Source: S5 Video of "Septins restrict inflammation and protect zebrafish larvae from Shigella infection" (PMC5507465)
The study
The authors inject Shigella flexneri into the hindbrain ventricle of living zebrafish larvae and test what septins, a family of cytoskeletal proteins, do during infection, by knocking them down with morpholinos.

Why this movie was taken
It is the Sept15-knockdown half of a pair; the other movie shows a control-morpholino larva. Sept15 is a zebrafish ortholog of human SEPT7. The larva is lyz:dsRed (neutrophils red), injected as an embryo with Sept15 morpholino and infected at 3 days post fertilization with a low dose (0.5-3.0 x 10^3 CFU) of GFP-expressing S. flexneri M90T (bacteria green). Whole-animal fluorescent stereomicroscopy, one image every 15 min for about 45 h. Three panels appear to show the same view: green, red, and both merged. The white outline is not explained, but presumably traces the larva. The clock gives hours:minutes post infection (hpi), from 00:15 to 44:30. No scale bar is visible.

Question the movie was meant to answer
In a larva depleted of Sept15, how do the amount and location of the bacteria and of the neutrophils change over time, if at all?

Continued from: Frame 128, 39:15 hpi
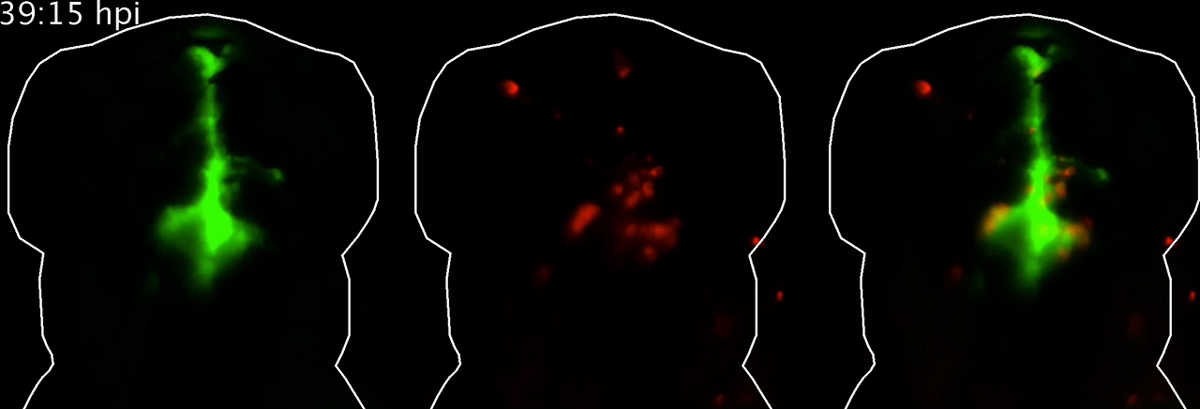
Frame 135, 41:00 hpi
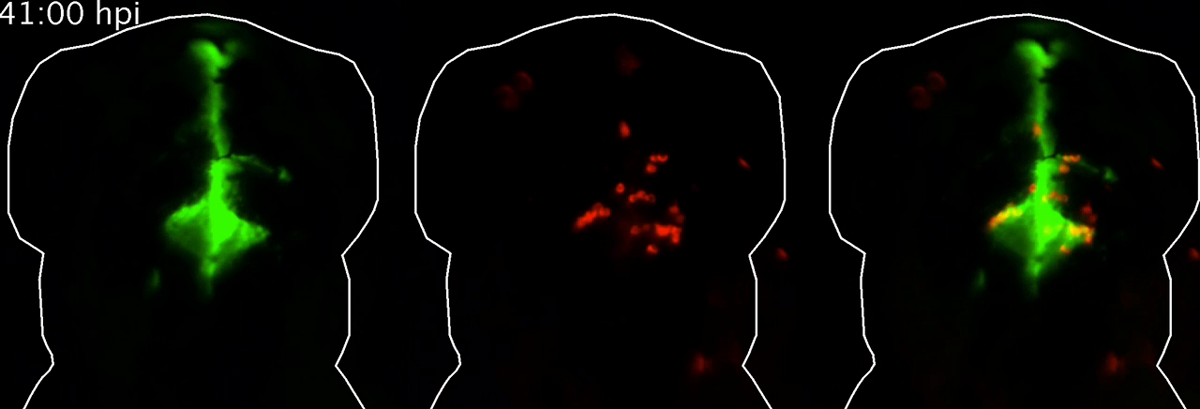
The Sept15-depleted larva's neutrophils still crawl and sample several bacterial sites, but contact does not clear Shigella. One neutrophil enters from the flank on the side-arm knot's side, travels forward and elongates by 40:00, then slows outside the infection, so a mobile supply remains. Another appears to overlap GFP at the tip of the forward side arm, on and off from 39:30 to 40:30. A cell, probably the same one, then lies between the tip and the older knot, and cells sit at the knot's edge by 41:00. GFP at the tip persists, suggesting brief contact or incomplete uptake. A third cell moves rearward along the forward band and settles on it from 40:30, perhaps held by bacteria there.

Shigella's extent is unchanged. As focus returns to the hindbrain, the lobe cluster resolves into a row along the margin. A GFP spot behind that lobe sharpens without neutrophil signal, so its earlier fading was probably defocus rather than killing.

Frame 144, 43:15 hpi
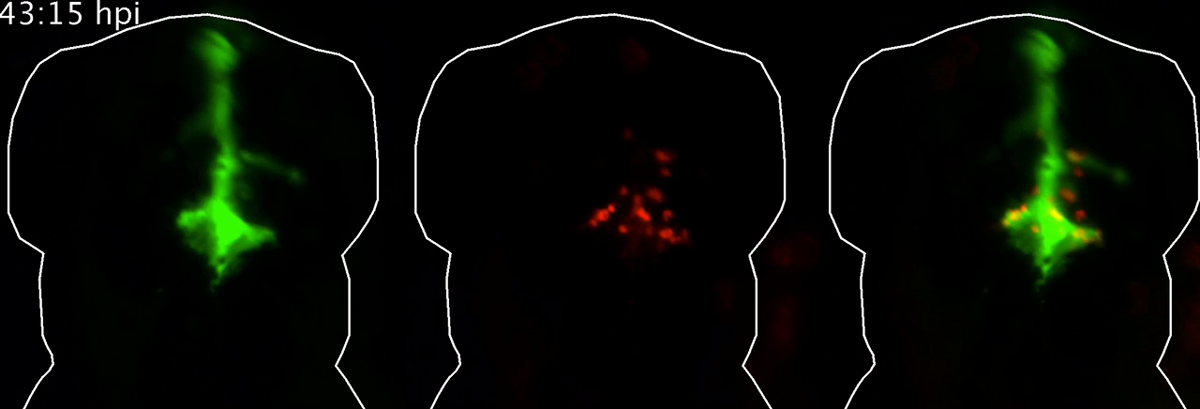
The neutrophils of the Sept15-depleted larva still travel to Shigella from outside, but their numbers are now falling. A neutrophil appears well behind the hollow lobe at 41:45, and by 42:00 one, probably the same cell, lies closer and elongated. Another elongated cell appears near the forward side arm at 41:45, so recruitment or patrolling probably continues. Even so, total neutrophil signal drops by about 30%, and the drop is already under way at 42:00, when cells are sharply focused, so blur is not the main cause. Death or departure could explain it; in earlier Shigella-infected larvae, phagocyte numbers collapsed when growth was not controlled (PMC3764221). The knot loosens early and cells shift toward the centre of the mass by 43:00.

From 41:45 to 42:30 a small spot with both neutrophil and GFP signal lies far behind the hindbrain on the midline, joined by a second nearer one at 42:30. These are probably neutrophils carrying bacteria, and both are gone from view by 42:45.

After 42:30 the hollow lobe narrows slightly and its neutrophil-lined rim draws inward, but its dim interior remains. Local clearance, ventricular narrowing or the specimen's small sideways shift could explain this. The GFP spot behind the lobe nearly vanishes then too, so its killing remains unproven. The main mass and forward column persist.

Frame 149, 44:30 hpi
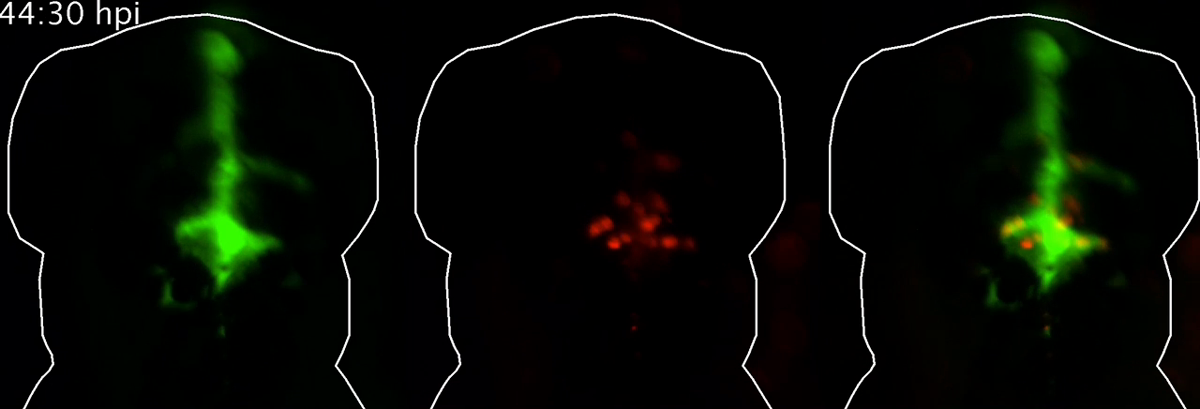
The Sept15-depleted larva ends the movie with Shigella still established and a reduced set of neutrophils still engaged. From 43:45, GFP strengthens behind the hollow lobe and by 44:30 forms a curved, branching patch without neutrophil signal; a fainter patch emerges on the opposite side from 44:00. Bacteria may be spreading along paired spaces beside the hindbrain, or sitting in unlabelled macrophages. The neutrophils also blur by 44:30, however, so a focus shift may have revealed existing bacteria. A tiny spot farther back on the midline overlaps neutrophil signal, possibly a cell carrying bacteria.

Neutrophils beside the forward exit draw onto the central mass by 43:45. Another appears inside the hollow lobe at 44:15 and stays, so cells can enter the lobe's area as well as line its margin. Almost every neutrophil still visible is on or beside the mass, and their total signal stays about 40% below its level at 40:30, with no sign of replenishment from the flanks.

Overall, neutrophils were recruited but never cleared the bacteria. In the paired control-morpholino larva, GFP fades to a few specks by 44:15 while many neutrophils remain, which fits a need for Sept15, although one larva of each kind cannot establish it.

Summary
The Sept15-depleted larva fights Shigella with innate immunity alone: bacterial products and host signals draw neutrophils into the hindbrain ventricle, where they can engulf bacteria, and the outcome depends on killing versus bacterial growth. At 00:15 the bacteria are few and confined, and neutrophils lie only at the sides and farther back. Neutrophils first overlap bacteria at about 02:15 to 02:30, arrive in dozens by 05:00 and swarm onto the main focus by 06:30. Bacterial signal then nearly levels off and dips slightly from 10:15 to 12:00, and the rear streak is lost, which suggests partial killing. The swarm loosens by 11:15, and after the gap from 12:45 to 18:30 growth resumes. By 24:30 bacteria form a continuous midline band, probably by multiplying and spreading through ventricular space. Their signal more than doubles again between 24:30 and 40:30, in the main focus and especially along the forward column, while neutrophils gather in changing knots, mostly at the margin. It then levels off. Neutrophil signal falls by about 40% after 40:30. At 44:30 bacteria still run from the hindbrain to the front of the brain, with patches behind the hindbrain.

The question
This movie answers the question clearly for this larva, but only partly for Sept15's role. Bacterial signal grows from a faint midline patch (00:15) to a strong band (24:30), keeps growing to about 40:30 and is never cleared (44:30). Neutrophils move from the flanks onto the bacteria, become scarce on the flanks after about 26:15 and decline overall from 40:30; the late fall is seen even in sharply focused frames. In the paired control larva, bacterial signal peaks near 12:00, is roughly halved by 20:00 and shrinks to a few specks by 44:15, while neutrophil signal stays at about three quarters of its peak. The contrast fits published reports that Sept15 morphants are more susceptible, have fewer neutrophils and show more cell death (PMC5894947). Still, this is one larva of each kind, with bacteria placed differently, and GFP is not a bacterial count where the signal saturates. The movie cannot separate weaker killing from fewer neutrophils or excess inflammation.

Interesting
1. Neutrophils line the bacterial mass rather than filling it (32:45, 39:00). The mass may be too large to engulf, or a tissue boundary may block entry. I am moderately sure of the pattern in projection, less of the cause. Confocal or light-sheet imaging with a ventricular dye would test it.

2. Neutrophil clusters form, dissolve and reappear at different sites for hours (26:30 to 43:00), suggesting that local attractants compete. I am fairly sure of the regrouping, unsure of the signal. Tracking cells every minute while blocking leukotriene B4 or chemokine receptors would test it.

3. Bacterial signal appears outside the main mass without neutrophil signal, at one spot from 28:00 to 29:00 and in a branching patch by 44:30, and together with neutrophil signal far back on the midline at 41:45 to 42:30. The first could be bacteria in macrophages, tissue or side spaces; the last may be neutrophils carrying bacteria away. I am confident of the early spot, but less that the late patch is new spread because focus shifted. Labelled macrophages and optical sectioning would distinguish these.

